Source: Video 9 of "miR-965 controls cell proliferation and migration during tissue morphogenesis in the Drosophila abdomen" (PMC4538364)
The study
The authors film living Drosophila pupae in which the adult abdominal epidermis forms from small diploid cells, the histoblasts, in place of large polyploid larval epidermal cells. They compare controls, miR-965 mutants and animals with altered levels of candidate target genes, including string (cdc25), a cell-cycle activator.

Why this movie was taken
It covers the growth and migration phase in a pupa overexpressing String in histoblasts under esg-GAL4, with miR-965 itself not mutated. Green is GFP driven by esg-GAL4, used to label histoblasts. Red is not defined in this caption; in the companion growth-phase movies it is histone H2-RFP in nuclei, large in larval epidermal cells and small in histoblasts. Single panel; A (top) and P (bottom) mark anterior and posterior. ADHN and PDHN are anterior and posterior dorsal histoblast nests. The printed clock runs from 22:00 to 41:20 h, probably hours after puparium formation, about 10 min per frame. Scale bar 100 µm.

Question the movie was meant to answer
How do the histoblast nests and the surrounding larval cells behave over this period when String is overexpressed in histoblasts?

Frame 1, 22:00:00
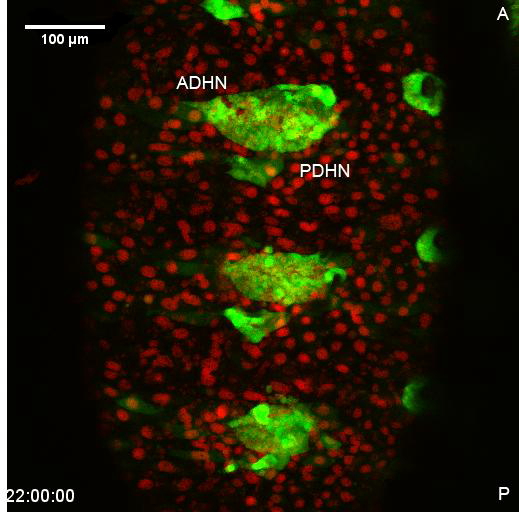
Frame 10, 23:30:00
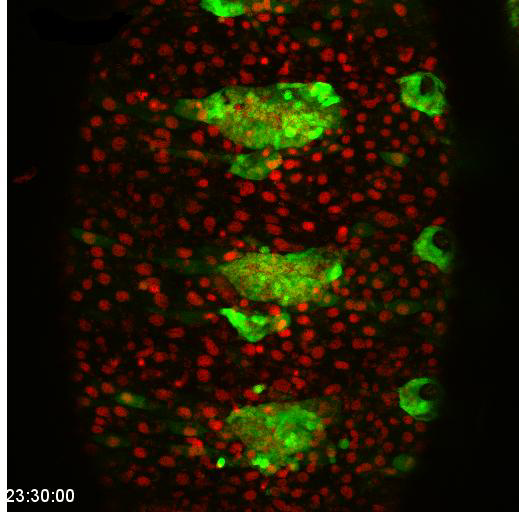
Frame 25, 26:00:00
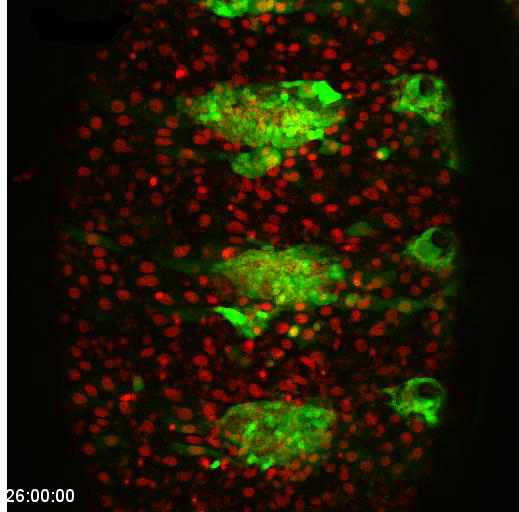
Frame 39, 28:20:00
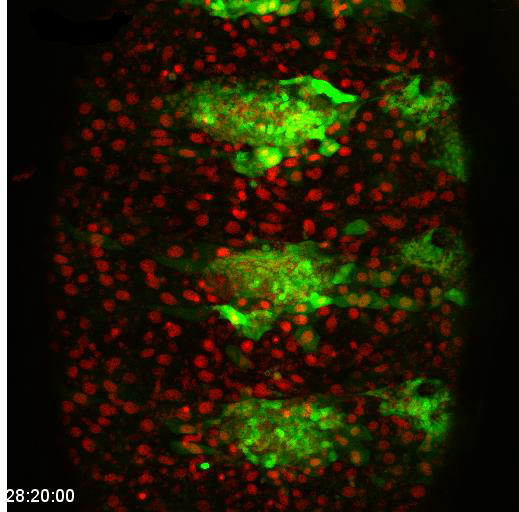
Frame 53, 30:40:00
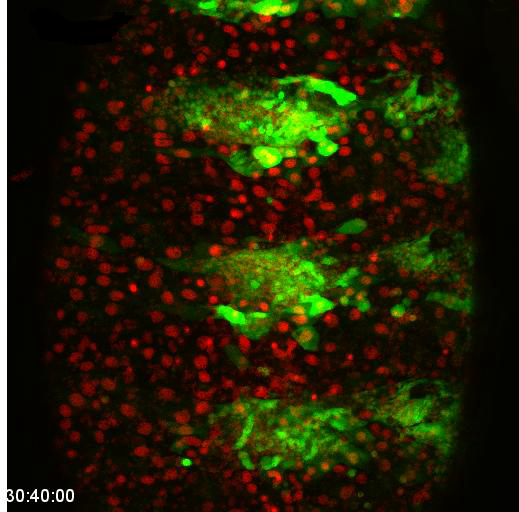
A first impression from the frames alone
The posterior nests never become sheets of small cells, while the ADHN a few cells in front does. Seen: from the first frame the ADHNs hold many small crowded nuclei. The PDHN positions hold a few bright cells, some with large nuclei, and stay that way for 19 h. Known: String drives mitotic entry, and forced String can make histoblasts divide early. Inference: if both nests express the driver, they differ in sensitivity. PDHNs start with fewer founders, so early division without growth, or death, could exhaust them first. Posterior-compartment identity or stronger early driver activity could also explain it. The defect predates filming, so this movie shows the outcome and not the cause.

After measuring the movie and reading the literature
Rear progenitor nests undersized under String overexpression
In one fly pupa forced to make extra String, the two rear clusters of skin progenitors that could be measured were less than half the control size at 22 hours, and 8 of 26 large neighbouring nuclei, probably old larval cells, later came to lie in the green progenitor marker.

Not tested: no other String growth-phase movie exists, and nest counts at 9-22 h, cell-death staining and driver strength are unavailable. Cause is therefore inference, and the contrast rests on two nests in one pupa.

Each dorsal hemisegment carries a large anterior and a small posterior histoblast nest. The reader saw the posterior nests as a few bright cells throughout, exhausted early because they start with fewer founders.

The size defect is real in 2 of 2 measurable posterior nests. At 22 h they cover about 1700 and 2050 um2, against 4200-4800 in control and 3500-3700 in rescue. Relative to their anterior nests they are 0.15 and 0.27, against 0.31-0.47 in six nests from three comparison movies. No net growth was detected over four hours, but this varies from -9% to +11% with threshold, and control growth is itself modest. Control and rescue posterior nests later merge into a sheet. The third nest of this pupa cannot be divided and spreads.

The bright cells are mixed. One bright cell persists in the middle nest throughout, as the reader said. Others are newcomers: of large nuclei near the nests that began without green, 8 of 26 gained it, against 0 of 13 far away and 2 of 35 around control posterior nests. They are probably larval cells, and the paper describes the same in miR-965 mutants. Overlap with green cells in projection is not excluded. Whether the patches lack small nuclei is unresolved: the movie is soft and compressed, and one posterior nest is as spotted as the anterior ones.

The cause is open. In the 0-9 h String pupa the posterior nest starts crowded, about 25 nuclei by eye against 8-10 in control. That argues against a standing shortage of founders. Yet it does not clearly increase, fragments appear, and its area is flat while control gains 30%, which fits the reader's suggestion of death. The anterior nest there does no better, so this movie does not show a posterior-specific effect.

The paper reports asynchronous division, death and slow expansion under String without separating nests in the passages read, and prints apparently this pupa in Figure 5-figure supplement 2. Speed and adult-defect plots do not separate nests. Ninov 2009 shows premature division under String, and small unfused dorsal nests when EGFR is blocked. Six searches gave no posterior-specific report. String nests vary widely in speed, so variability is the leading rival for the contrast. I score it as a new case of a known defect.

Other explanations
1. Variability between nests and animals, about 45% for the anterior/posterior contrast. For: UAS-stg nest speeds range from about 1 to 18 um/h, adult defects in 97 of 469, the third nest spreads, one pupa only. Against: 2 of 2 separable PDHNs small, 0 of 6 in comparison movies.
2. Early division then death exhausting the PDHN, about 15%. For: fragments and flat area in V8; founders about 5 against 18 in ADHN. Against: the V8 PDHN starts above control, and the V8 ADHN does no better.
3. Posterior-compartment identity, about 10%. For: both PDHNs affected. Against: V8 PDHN/ADHN area ratio is above control (0.56-0.78 against 0.19-0.31). No engrailed data.
4. Stronger driver in the PDHN, about 5%. Frame 2 green is 90 and 133 against 135 and 124 in ADHNs; late GFP does not test early driver strength.
5. PDHN partly merged or under the ADHN edge, about 8%. Against: a visible gap in frames 1 and 12.
6. Other imaging artefact, under 5% for size (three thresholds). For small-nucleus content it cannot be excluded.

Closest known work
PMC4538364 (source, opened): nearest. Same experiment and general defect, apparently the same pupa in a figure; LEC GFP gain is described for the miR-965 mutant. Left as new: the PDHN/ADHN size ratios in one pupa, and a count of GFP gain under UAS-stg.
PMC2672598 (Ninov 2009, opened in passages): UAS-String causes premature histoblast division in larvae (ventral nests shown), with overgrowth under constitutive expression (unpublished there); founders about 18 ADHN and 5 PDHN; dominant-negative EGFR gives unfused dorsal nests with fewer cells at 24 h. In the passages read, no anterior/posterior contrast under String. Its overgrowth differs from the small nests here.
Search abstracts only, not opened: PMC8967408, PMC4207640, PMC3314956; as shown they do not mention a PDHN-specific String effect.

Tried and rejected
Red spot density as a small-nucleus test: not discriminating. Automated V1/V8 peaks: over-split large control nuclei, missed crowded ones, counted debris and background; an earlier reading that the V8 PDHN 'gains more' was withdrawn after viewing. First five tracked nuclei were chosen because they were green later, so an unselected count replaced them. Splitting the third nest: not possible. Bleed-through as the source of green in large nuclei: unlikely, red changes little. 'Does not grow' narrowed to no net growth detected.

